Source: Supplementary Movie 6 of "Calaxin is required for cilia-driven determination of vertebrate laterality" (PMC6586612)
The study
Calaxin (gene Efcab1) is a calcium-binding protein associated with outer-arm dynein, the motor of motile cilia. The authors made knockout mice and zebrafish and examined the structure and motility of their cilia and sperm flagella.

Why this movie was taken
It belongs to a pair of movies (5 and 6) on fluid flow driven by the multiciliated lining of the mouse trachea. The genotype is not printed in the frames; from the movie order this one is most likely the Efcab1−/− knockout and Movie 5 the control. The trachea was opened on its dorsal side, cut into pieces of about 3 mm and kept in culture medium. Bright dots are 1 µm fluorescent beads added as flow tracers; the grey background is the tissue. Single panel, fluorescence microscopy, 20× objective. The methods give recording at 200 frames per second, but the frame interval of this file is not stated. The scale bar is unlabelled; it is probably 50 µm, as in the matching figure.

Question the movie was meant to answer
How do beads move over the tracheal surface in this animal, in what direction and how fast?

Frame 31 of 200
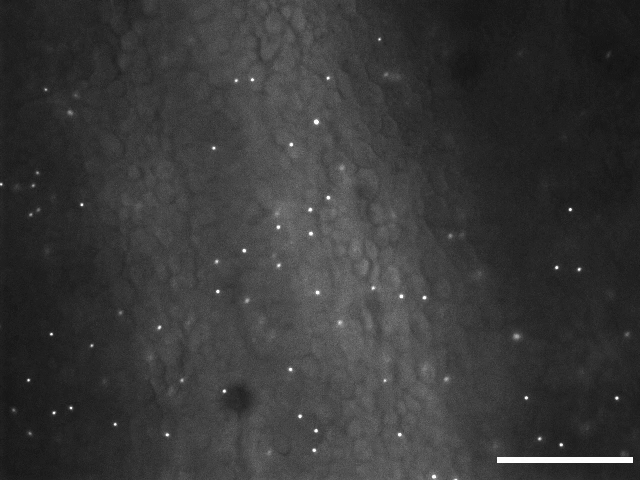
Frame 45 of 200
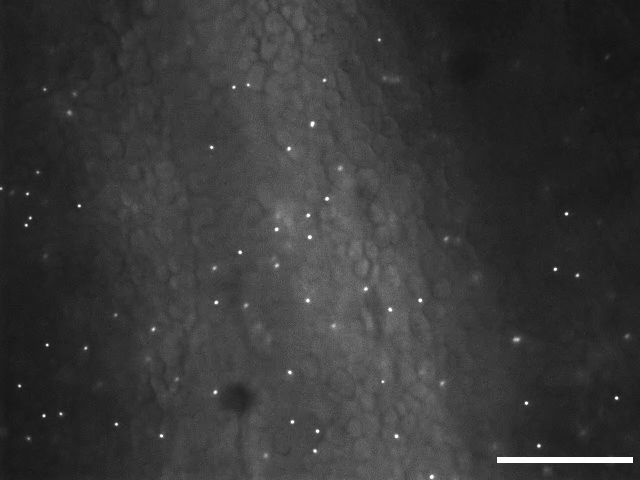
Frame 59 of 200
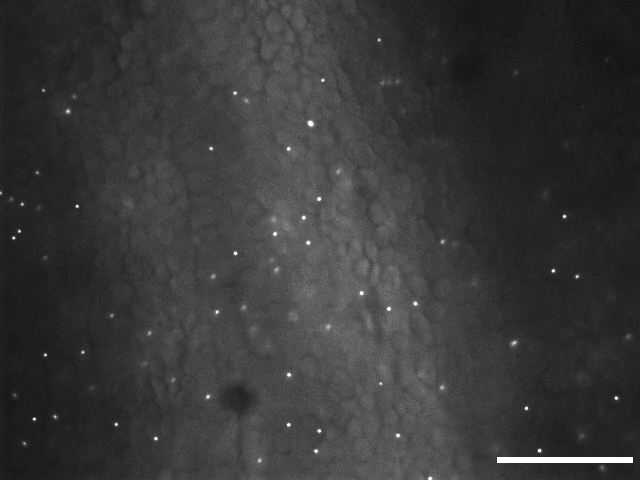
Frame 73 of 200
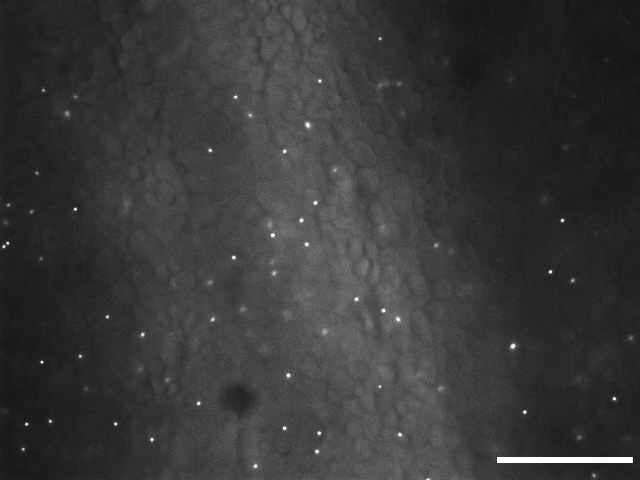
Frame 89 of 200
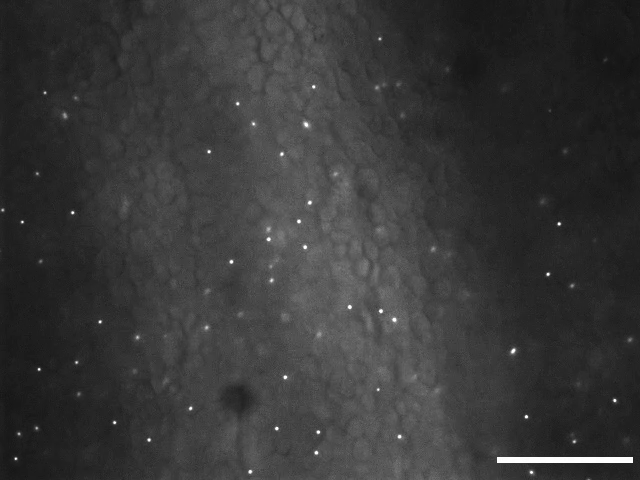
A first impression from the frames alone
Rare one-frame kicks carry single beads 2.6-4.6 µm, always downstream. Seen (earlier tracking, bar taken as 50 µm): eight single-frame steps of 2.6-4.6 µm against a usual 0.2 µm. All point downstream, several coincide with a focus change, and a sharp neighbour does not share the step near frames 70-71. Inference: these are probably single effective strokes striking a bead that dips into the ciliary tips. At 200 frames per second (unconfirmed) the speed would be hundreds of µm/s, plausible for a ciliary tip but far above bulk flow. If so, bead tracks could sample the power stroke of a presumed calaxin-null cilium directly, although no cilium is resolved. It is unexplained why a bead usually gets one kick rather than a series at the beat period, and why no backward kicks of this size occur. Release from stretched mucus is the main alternative.

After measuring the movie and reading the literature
Brief forward jumps of beads over windpipe cilia
In one movie of knockout mouse windpipe, 18 of 75 tracked beads make brief forward jumps of about 2-4 µm; similar jumps are more frequent in the one control movie, so pushes from beating cilia are the likely but untested cause, and nothing here is special to the knockout.

The cause of these jumps could not be tested: that needs arrested cilia, a side view or the raw recording, and the 40 calls are used up. What follows separates what is seen from what is inferred.

Airway cilia sweep forward fast and return more slowly, so a particle near their tips might advance in pulses. The first reader saw single beads jump forward in one frame. This is confirmed. Eight steps of 2.6-4.6 µm lie between frames 23 and 149, all downstream, and seven of seven cropped show a single bead moving. In the wider set, 18 of 75 beads kick; 38 of 12,084 steps exceed 1.5 µm forward and one backward. Drift is below 0.2 px. Stuck beads stay below the cut, although their largest step, 3.98 px, nearly reaches it.

Three parts of the account change. Kicks are not always solitary: 11 of the 18 kicked beads have at least two, and 22 of 42 intervals fall at 5-8 frames against 11.6 expected, with the band chosen after seeing the data. They are not peculiar to this movie: the control has 276 of 14,892 such steps, and 146 of 268 intervals at 4-6 frames, though its events were not cropped and 14 go backward. And neighbours are not wholly unaffected: nearby bead pairs share weak fluctuations.

Pushing by forward ciliary strokes is the best reading, at about 70%. Kick size resembles the tip excursion in Fig. 3e, and the direction and clustered intervals fit. Several results do not help. Most beads never kick, the autocorrelation is under 0.1, the mean spectrum peaks at the same frequency in both movies, the interval ratio is smaller than the slowing Fig. 3e suggests, and no backward dip precedes kicks. Contact, local flow and brief tip attachment cannot be separated. Mucus recoil remains possible.

Speeds at 200 frames/s should not be used. Fig. 3c -/- is this same recording, and its 0.2 s interval covers about ten movie frames by eye, so the file may run near 50 frames/s, or the caption and Methods disagree.

The paper reports halved flow and slower beating but not jumps of free beads; Fig. 3c is sampled too coarsely to show them. The nearest opened work is the paper itself, with beads bound to tips, then PMC5510807 on beads over nasal cilia. What is left as new is a count of kicks and their spacing in one movie per genotype: a modest case of known stroke physics.

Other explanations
Release from stretched mucus, about 12%: explains one-way jumps, not the clustered intervals or more kicks in the control. Methods describe DTT treatment and rinsing of tracheal pieces, not explicitly for the flow assay. Not testable here.
Bead briefly held by a ciliary tip and let go, about 10%: explains size and rhythm; predicts return strokes, of which only 1 over 4 px is seen, but a slow return in the knockout could hide them.
Tracker swaps, codec or dropped frames, about 3% for the Movie 6 set: contradicted by 7 of 7 crops, the one-way bias and the lack of key-frame excess. Swaps are more likely in the crowded control, where at least one listed step drops from amplitude 64 to 17 at a track end and nothing was cropped.
Passing through thin fast flow layers, or other causes, about 4%: could follow from the speed correlation; does not predict the intervals.
Tissue twitch, under 1%: drift under 0.2 px and neighbours do not jump together.

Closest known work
Nearest opened: PMC6586612 (source). Same: this recording, slower flow, and tip-bound beads with 2-3.3 µm strokes. Different: free-bead jumps are not analysed. Left as new: only the count of kicks and their intervals in free beads, in one movie per genotype.
PMC5510807 (opened, passages): 4.5 µm beads tracked over human nasal cilia in water, treated as passive tracers in an oscillating flow; no single-step kicks in the passages read.
PMC11870595 (opened, passages): 1 µm beads over brain ventricle cilia; flow paths, no stepwise kicks in the passages read.
PMC7817014 (opened, passages): altered beat of CFAP53-mutant tracheal cilia; no free-bead result in the passages read.
PMC6197291 and PMC3555913 (not opened, abstracts): bead or quantum dot on a ciliary tip, asymmetric strokes.

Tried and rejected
Swap, key-frame and drift artefacts as the source of Movie 6 kicks. Dim detections gave back-and-forth steps, including upstream ones (tracks 37 and 91); beads of mean amplitude under 25 were therefore dropped, which also drops one 8.4 px forward step (track 128). A recovery dip before kicks, suggested by crops, was not found. A clear genotype difference in the mean spectrum was not found. The neighbour table for the control was truncated in a check and rerun in a check. Brain-movie tracking failed. Pixel registration to Fig. 3c was not possible; matching is by eye.

